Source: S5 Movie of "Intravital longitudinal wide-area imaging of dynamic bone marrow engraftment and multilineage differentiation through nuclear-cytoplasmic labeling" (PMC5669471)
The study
The authors use a custom video-rate laser-scanning confocal microscope to image the calvarial (skull) bone marrow of living, anaesthetised mice after bone marrow transplantation. Donor c-kit+ marrow cells from H2B-GFP/β-actin-DsRed double-transgenic mice were injected intravenously into wild-type C57BL/6 recipients that had received sub-lethal irradiation (6 Gy).

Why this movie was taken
It is a magnified excerpt of time-lapse imaging done 3 days after transplantation, to follow individual donor cells. Single panel. Green is H2B-GFP (donor cell nuclei); red is DsRed (donor cell cytoplasm and nucleus); blue is the vasculature, labelled by intravenous anti-CD31 antibody conjugated to Alexa Fluor 647. Donor cells can look pink to whitish where colours overlap. Frames are 6 min apart; the printed clock (hours:minutes) runs from 02:42 to 03:54, 13 frames in all. Scale bar 10 µm.

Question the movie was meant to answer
How do individual transplanted cells behave over about an hour in the living marrow, relative to the labelled vessels and to one another?

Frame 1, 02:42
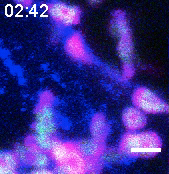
Three days after transplantation, donor-derived cells occupy the marrow around an irradiated host vessel, and several have the stretched shape of motile blood cells. The anti-CD31 antibody outlines the endothelium: one wall runs obliquely past the donor cells, with nearly unlabelled marrow on one side and a broad, dim, patchily labelled area on the other, probably lumen or a wall seen partly face-on. That area reaches about 40 µm from the wall without a clear opposite wall, which suggests a wide, perhaps dilated, sinusoid, the thin-walled vessel through which blood cells enter and leave the marrow.

In other studies, progenitors home using endothelial selectins, CXCL12 and VLA-4 binding to VCAM-1 (PMC3703413), and irradiated marrow sinusoids are still dilated on day 3 (PMC8825582). These cells may be original homers or their progeny.

H2B-GFP marks chromatin and DsRed fills the cell body. One DsRed-rich cell lies flattened along the wall with only dim nuclear signal. Another, about 25 µm long, touches the wall with one tip. Rounder cells, 8-12 µm across, sit together at the wall's end, and a crowded group, with two cells projecting from it, lies within or over the labelled area about 30 µm from the wall. Donor cells also give signal in the CD31 channel, perhaps their own CD31 (PMC2394654) or spectral bleed, so endothelium can be read only where none lies.

The next hour should show whether these cells are anchored, crawling or crossing the wall; one optical section cannot tell.

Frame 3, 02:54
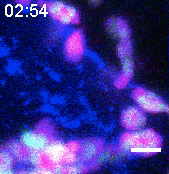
The donor cells split into two behaviours: some remodel and move against the vessel, while others stay put. The long cell whose tip touched the wall advances about 3 µm in the first six minutes and then holds. Its DsRed-rich, chromatin-poor tip bends across the CD31-marked line, with chromatin following behind and the rear shifting the same way. This looks like actin-driven crawling and possibly the start of entry into the vessel, though the cell could instead be passing above or below the endothelium.

In the crowded group, the cell projecting over the labelled area pulls back about 10 µm, and its elongated chromatin becomes compact and brighter. That probably reflects nuclear relaxation or reorientation, and is not evidence of mitosis. A neighbour's smaller projection also withdraws. The CD31 patches nearby rearrange, so endothelial deformation or a slight focal shift may contribute. The brightest DsRed-rich cell there slides about 3 µm deeper along the group, a second sign of movement.

The DsRed-rich wall cell loses its tapered end and becomes oval without leaving. The three cells clustered at the end of the wall hardly move, suggesting stable lodging and arguing against large tissue drift.

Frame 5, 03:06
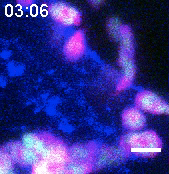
The long donor cell keeps probing the vessel but makes little further headway. For six minutes its DsRed-rich front barely moves, then the blunt tip sharpens into a thin point reaching about 2 µm farther past the CD31-marked line. Chromatin packs in just behind this neck, still almost all on the marrow side, while the cell's rear draws forward by a similar distance. This pattern fits actin-led protrusion followed by rear contraction, with the nucleus lagging, perhaps because it is the stiffer part at a narrow passage; crossing remains unproven. Its chromatin forms two lobes joined by a waist that lies some 5-9 µm behind the line, so this waist is a nuclear shape the cell already has and not a pinch made by the wall. A dim, chromatin-bearing body now stays behind the retracting rear, so what I called one cell may include a second, out-of-focus cell.

In the crowded group, the DsRed-rich projection flattens into a broad margin, and the compact chromatin beside it elongates and spreads. That reversal further favours nuclear deformation or reorientation over mitosis.

The wall cell becomes teardrop-shaped without leaving, suggesting active adhesion. The round cell at the wall's end stays put, while its elongated neighbour pulls its blunt end back about 2 µm.

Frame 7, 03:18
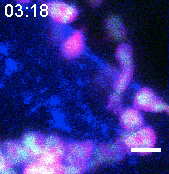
The long donor cell now pushes its nucleus through the CD31-marked line: almost no chromatin lay beyond it at 03:06, but by 03:18 roughly 40% of the chromatin and of the cell body does. Its front advances about 2 µm in the first six minutes and 3 µm in the next, while its rear follows mainly in the second step, for about 6 µm in all, and still trails some 10 µm on the marrow side. Its neighbours shift only slightly, so this is migration rather than drift. Chromatin that was about 3 µm wide thins to roughly 2 µm in a strand more than 10 µm long spanning the line, consistent with a nucleus squeezing through behind an actin-led front, probably driven from the rear by actomyosin. The two-lobed shape it had earlier may help it draw out this way. Transendothelial passage is more plausible, but the cell could still be gliding above or below the wall.

The front curves toward the round donor cell and nearly touches it, so it is probably crawling on a surface rather than floating free in flow.

The dim, chromatin-bearing body stays behind and is now separated by a gap, confirming a second cell.

The wall cell dims at 03:12, with other faint cells, and recovers by 03:18, which fits a brief focal shift; it holds its place and teardrop shape.

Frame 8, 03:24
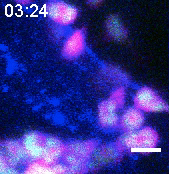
The long donor cell clears the endothelial line, bringing the rest of its nucleus across, releasing its rear and contracting onto the vessel side. Its trailing end travels about 14 µm in six minutes while its front gains only about 5 µm, so the cell shortens from about 24 to 14 µm. This is its fastest phase so far, as expected if the nucleus had been the main obstacle and rear actomyosin then pulled in the tail. The stretched chromatin regathers into a broad front lobe, bent round a paler centre, trailed by a DsRed-rich, chromatin-poor tail that resembles the uropod of a crawling leukocyte. So fast a recovery from strand to compact lobe points to a very deformable nucleus.

The departed cell uncovers a faint, flattened DsRed haze lying along the line where it had been. It was already present beside the cell earlier, so it is probably another, out-of-focus donor cell. Its signal overlaps the CD31 signal there, so endothelial continuity or resealing cannot be judged at the crossing site. The squeezing makes passage through the wall plausible, but gliding past above or below it fits as well.

The cell stays beside the round donor cell, so it is probably still adherent. The wall cell, round neighbour and dim body left behind hold their places.

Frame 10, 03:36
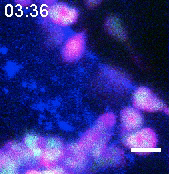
The migrating donor cell keeps crawling, leaving its round neighbour and stretching to the crowded donor cells that lie within or over the labelled vessel area. In the first six minutes its front reaches that group, about 10 µm farther, while the rear follows by roughly 6 µm. The rear then draws in another 4 µm or so, and the front merges with the crowd, so contact cannot be told from overlap. Chromatin elongates along the path ahead of a blunt, DsRed-rich, chromatin-poor rear, supporting the uropod reading.

Elongated movement at about 1-2 µm/min suggests traction on a surface, endothelial or stromal, rather than release into flow. This may be luminal crawling after entry, or passage over the vessel's outside to a group lodged there; the frames do not show departure into the circulation.

A second donor cell has also been moving: the brightest DsRed-rich cell of the crowd, which has slid along the group since the start, now passes largely out of view toward the group's interior. Motility is therefore not confined to the cell at the wall.

The dim cell left in the marrow narrows as a faint DsRed process, about 10 µm long, appears beside the wall, perhaps its own exploratory protrusion. The wall cell becomes more oval but stays put, as does the round neighbour.

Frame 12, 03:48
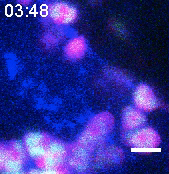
The migrating donor cell stops travelling and reshapes where it met the crowded donor group. Its free end stays within about 2 µm of its earlier position, while its narrow, DsRed-rich tail first becomes a small knob on a broadening body and then merges into a rounded lobe some 8-9 µm wide. Chromatin spreads back toward that former rear, so the uropod was a transient polarity rather than a fixed one. As the cell relaxes, at 03:42, its chromatin opens into a ring around a pale centre. Immature mouse neutrophils and other marrow myeloid precursors have ring-shaped nuclei (PMC3478162), so this may be a young myeloid cell, though a nucleolus or optical overlap could also leave a hole. The cell has probably lost its front-rear actomyosin bias, perhaps because its neighbours block it or adhesion holds it. It shows no sign of being swept away by flow.

The wall cell briefly tapers, then rounds up to about 8 µm without leaving, and the elongated cell at the wall's end draws in its tail. A faint DsRed-bearing body on the vessel side near the wall cell, present from the start, continues the brightening it began at about 03:30, while the dim marrow cell fades and its process disappears. Movement in depth or a slight focal shift could explain both.

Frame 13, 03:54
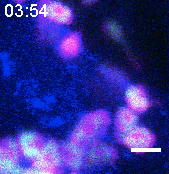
The migrating donor cell ends the hour parked against the crowded donor group, held by adhesion or blocked by its neighbours. Vessel patches and donor cells all shift together by about 2 µm, so this is tissue drift; relative to them, the cell's free end moves under 1 µm. It stays elongated, with ring-like chromatin spread through the lobe that was its uropod, so it has not rebuilt the crawling shape. There is still no sign of release into flow.

The dim marrow cell brightens again and its thin DsRed process, now 10-15 µm long, reappears, while the faint body near the wall cell dims but stays brighter than in the first half hour. This opposite pairing favours a slight focal shift for the changes at 03:48, with some slower movement of the faint body beneath it.

In the crowd, one cell's compact chromatin stretches into a curved band, again without division. The wall cell stays put. The round neighbour now looks joined to the large cell beside it, because a fainter donor body that has been filling the gap since about 03:12 spans both. Over this hour, one cell relocated past the endothelial line and another slid through the crowd, while most neighbours only reshaped in place; whether the first entered the lumen remains unproven.

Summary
Three days after transplantation, donor cells sit around a wide CD31-labelled host vessel, probably a sinusoid, whose thin wall normally lets blood cells pass. Most donor cells stay put and only change shape. One elongated cell, touching the wall at 02:42, pushes a DsRed-rich, chromatin-poor tip past the endothelial line by 02:48-03:06, while its chromatin stays behind. By 03:18 some 40% of its chromatin is across, drawn into a strand about 2 µm wide; the rest follows by 03:24, as its rear springs forward about 14 µm. It then crawls past a round neighbour, with chromatin ahead of a uropod-like tail, and reaches the crowded group by 03:30-03:36. By 03:48 the tail has become a broad lobe, and the cell stays there to 03:54. A second, DsRed-bright cell slides along the crowd and largely leaves view by 03:36. The sequence fits actin-led protrusion, a lagging nucleus and rear contraction, though the actin and myosin are inferred. No division or release into flow is visible.

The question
The movie answers this partly. Individual donor cells clearly behave differently: one crosses the line of the vessel wall, another shifts within the crowd, and the wall cell and the cells at the wall's end keep their positions and reshape (02:42 against 03:54). The first cell relocates from the marrow side past the CD31 line (02:48-03:24). It passes close to the round neighbour at 03:18-03:24 and joins or overlaps the crowd at 03:30-03:54. One optical section cannot separate luminal entry from crawling over the vessel's outside, or contact from overlap. The crowd lies within or over the labelled area with no visible opposite wall, and a faint donor body overlies the crossing site, so lumen entry is possible but not favoured. Late tissue drift and probable focal shifts also limit small measurements. Two moving cells cannot show how common this is.

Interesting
1. The nucleus may limit passage. The tip crosses first, waits, and then chromatin thins from about 3 to 2 µm across the line before the rear releases. A chromatin waist was already present well behind the line, so part of the narrowing is the nucleus's own lobed shape. Moderately sure. Fast z-stacks with a labelled lumen would test for a pore; inhibiting myosin II or stiffening the nucleus with lamin A should change the delay.

2. The migrating cell and several neighbours show ring-like chromatin. Myeloid precursors with ring-shaped nuclei are known in mouse marrow, including immature neutrophils (PMC3478162), so some c-kit+ donor cells may already be giving myeloid progeny by day 3. Low to moderate confidence, since a nucleolus or overlap can mimic a ring. Ly6G/CD11b labelling and a z-stack would tell. The DsRed-rich wall cell instead has a dim, compact nuclear signal, so it is probably nucleated with low H2B-GFP.

3. The migrating cell loses its uropod-like tail after meeting the crowd. Contact, crowding or local adhesion could act as a stop signal. Low to moderate confidence, given overlap and one example. Tracking many encounters in 3D, with and without blocking VLA-4/VCAM-1 or CXCR4, would separate these.

